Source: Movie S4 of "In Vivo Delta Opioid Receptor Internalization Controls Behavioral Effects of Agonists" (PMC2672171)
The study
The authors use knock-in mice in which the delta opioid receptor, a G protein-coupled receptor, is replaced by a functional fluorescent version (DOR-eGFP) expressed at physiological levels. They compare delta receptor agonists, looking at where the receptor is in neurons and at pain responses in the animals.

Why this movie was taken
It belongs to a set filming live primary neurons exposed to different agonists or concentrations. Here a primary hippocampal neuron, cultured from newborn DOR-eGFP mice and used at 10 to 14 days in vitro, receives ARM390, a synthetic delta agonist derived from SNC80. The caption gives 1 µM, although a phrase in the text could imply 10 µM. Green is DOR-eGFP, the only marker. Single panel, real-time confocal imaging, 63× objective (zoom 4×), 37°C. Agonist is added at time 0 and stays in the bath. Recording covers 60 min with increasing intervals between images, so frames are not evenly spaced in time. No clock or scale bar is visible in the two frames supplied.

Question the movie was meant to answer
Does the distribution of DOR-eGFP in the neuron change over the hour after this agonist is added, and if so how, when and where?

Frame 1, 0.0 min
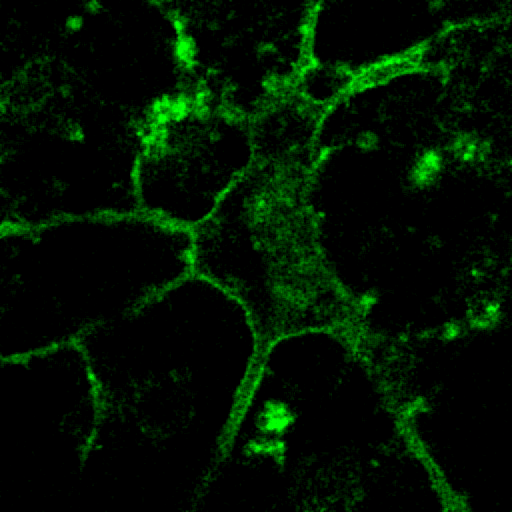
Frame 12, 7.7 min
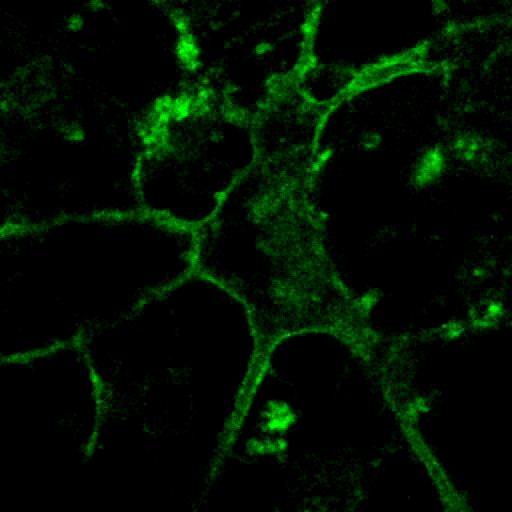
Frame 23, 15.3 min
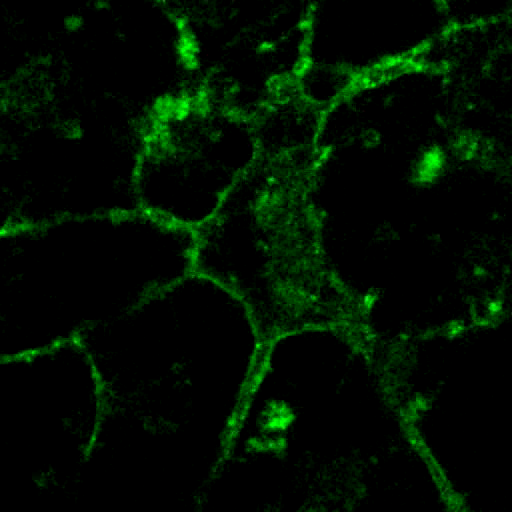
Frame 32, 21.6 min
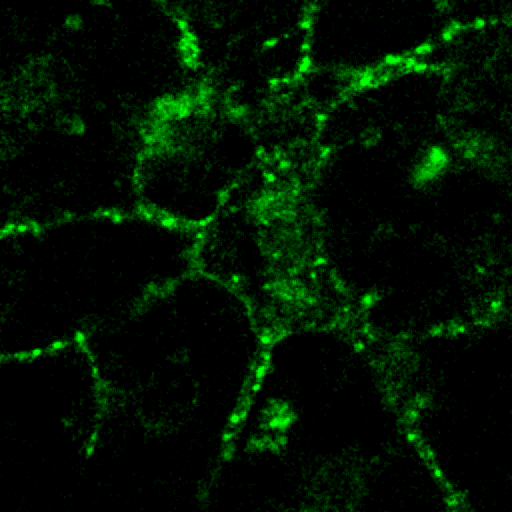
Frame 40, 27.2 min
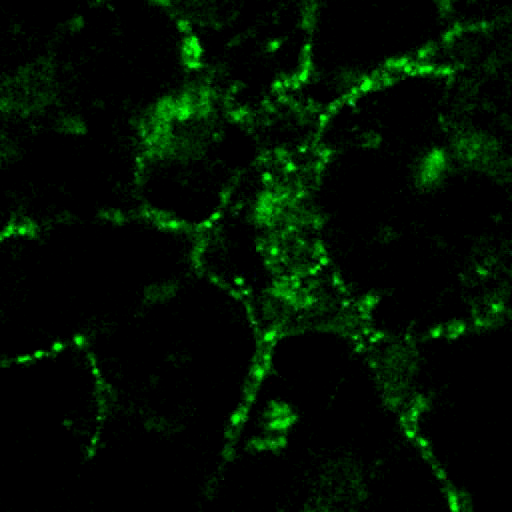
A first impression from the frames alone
Receptor accumulates at juxtanuclear sites already marked before any puncta form, ending as a ribbon-like shape. A slightly denser patch at the upper-body site is visible at 0-1.4 min. The same place becomes the compact body by 36 min, and from about 50 min a strip runs down from it along the nucleus-facing edge of the somatic pool. A fixed site and ribbon shape resemble a Golgi ribbon or TGN at least as well as scattered lysosomes (inference). If so, endocytosed DOR may reach the TGN by retrograde traffic, or agonist may raise retention or export of newly made DOR by acting on internal receptor (ARM390 is a small non-peptide and may enter cells). The notes favour degradation, but the picture does not choose.

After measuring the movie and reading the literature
Swallowed opioid receptors gather at pre-marked spots
In one filmed neuron, the two places beside the nucleus where the opioid receptor piles up after the drug were already slightly richer in receptor before vesicles formed, but one green colour cannot say whether they are Golgi, lysosomes or a mixture.

What cannot be tested comes first: this movie has one colour, so no organelle is identified and the source of the gathered receptor is not traced.

Delta receptors in this neuron begin mainly on the surface, with a dim pool in the cell body. After ARM390 the surface thins, vesicles appear, and receptor gathers in two juxtanuclear bodies. In this one neuron, both bodies were marked beforehand. Averages of early frames show two faint patches, about 1.7 and 1.5 times mid-pool, becoming about 3.5 and 2.5 times. The early map reproduces itself between odd and even frames (0.98), and matches the late map better than all 440 shifted versions, even after removing position and edge-distance trends (0.65 against a maximum of 0.53).

The ribbon is not supported. The strip is dimmer than mid-pool until frame 30, doubles it only from frame 67, and its link to the lower body fades. It is a late blob.

The other three movies narrow the claim. Somatic maps persist clearly with SNC80, marginally with Met-enkephalin, and also without internalization at 100 nM ARM390. Persistence therefore reflects stable cell layout. Preferential gain at initially bright sites is strong only here (0.47, against 0.30, 0.19 and -0.64), and none of the three shows the two compact bodies plus strip.

The best reading is ordinary: endocytosed receptor travels to the organelle-rich zone where a basal Golgi or endosomal pool already sits. Membrane signal halves before the bodies half-fill, and the non-internalizing neuron gains little. Against a firm order, the upper body's first rise coincides with puncta onset, and dendritic and body half-times overlap. Field signal rises transiently, so the budget permits redistribution without proving it. Saturation, bleaching, possible focus shift and uneven intervals limit the timing.

The source paper reports lysosomal overlap for the other two agonists and shows perinuclear gathering in Figure 1A, without discussing pre-marked sites. Related cultures show LAMP1 overlap; Golgi delta receptor is described in neuronal cells; delivery of an internalized receptor to the TGN is known for TSH receptor. Three relevant papers could not be opened, so absence from print is not established.

Seen: two pre-marked sites in one neuron, later filling, a late discontinuous strip. Inferred: every organelle name and route. Golgi entry or retention stands at about one in five to seven; Golgi and lysosome markers with surface pulse-labelling would settle it.

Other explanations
1. Endocytosed DOR enters the TGN: about 15%. For: fixed pre-marked sites, preferential gain there; TSH receptor does this in primary thyroid cells, about 60% by 30 min. Against: no continuous ribbon, strip not pre-marked; DOR is usually lysosome-sorted.
2. Agonist changes retention/export of internal or new DOR: about 7%. For: permeant SNC80 activates Golgi DOR in PC12 cells; upper-body rise starts as early as puncta and the field total rises for a while. Against: 100 nM ARM390, well above its 2.3 nM Ki, gives little soma gain. ARM390 permeability untested.
3. Thicker cytoplasm, proportional brightening or focus shift as the whole explanation: about 12%. For: the map also persists without internalization in S3; neighbouring cell loses detail over the hour; single plane. Against: gain is unequal (strip 5-7 fold, upper about 4, mid-pool about 2), survives edge-distance correction, and reference debris dims 28.5 to 13.8.
4. Random early density: about 1%; excluded by split-half and 20-frame persistence.
5. Early patch is pre-existing lysosomes/endosomes, not Golgi: inseparable from the best reading without markers.

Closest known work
Nearest: PMC2672171 (source, opened): same movies, internalization, lysosomal overlap, perinuclear gathering visible in Figure 1A. Left as new: only the match between basal patches and later bodies in one ARM390 neuron.
PMC7583997 (opened, passages): DOR-eGFP/mu-mCherry hippocampal cultures, LAMP1 overlap up at 60 min of CYM51010; different ligand, no before/after map.
PMC8208814 (opened, passages): Golgi DOR in neuronal cells (cited there) and TGN38-overlapping DOR in NGF-treated PC12 cells, activated by SNC80; explains a basal patch, does not track its filling.
PMC5585343 (opened, passages): internalized TSH receptor accumulates in a marker-defined TGN; other receptor and cell.
PMC8841419 (review, opened, passages): DOR preferentially goes to lysosomes.
PMC2577128 (abstract only): multivesicular bodies move to the cell centre as they mature.
PMC1480468, PMC5531736, PMC5394893 (DOR-eGFP mouse; TGN export; PTEN checkpoint): could not be opened, so not tested.

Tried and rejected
Chance early patch: rejected. Smooth cytoplasm gradient/edge distance as cause of map match: rejected for the main movie and S2, marginal for S1. Pure gain scaling: rejected, fold-gains differ. Duplicates, drift: not responsible. Claim that site memory depends on internalization: rejected, S3 keeps its map too. Claim that dendritic vesicles clearly precede the bodies: withdrawn, half-times overlap. Claim that field total never grows: withdrawn. First strip box was partly off the structure and was redrawn after viewing. Axon, right-dendrite and unnormalised dendrite granularity failed as timing controls. Continuous ribbon: rejected in this plane. Focus shift: not excluded.

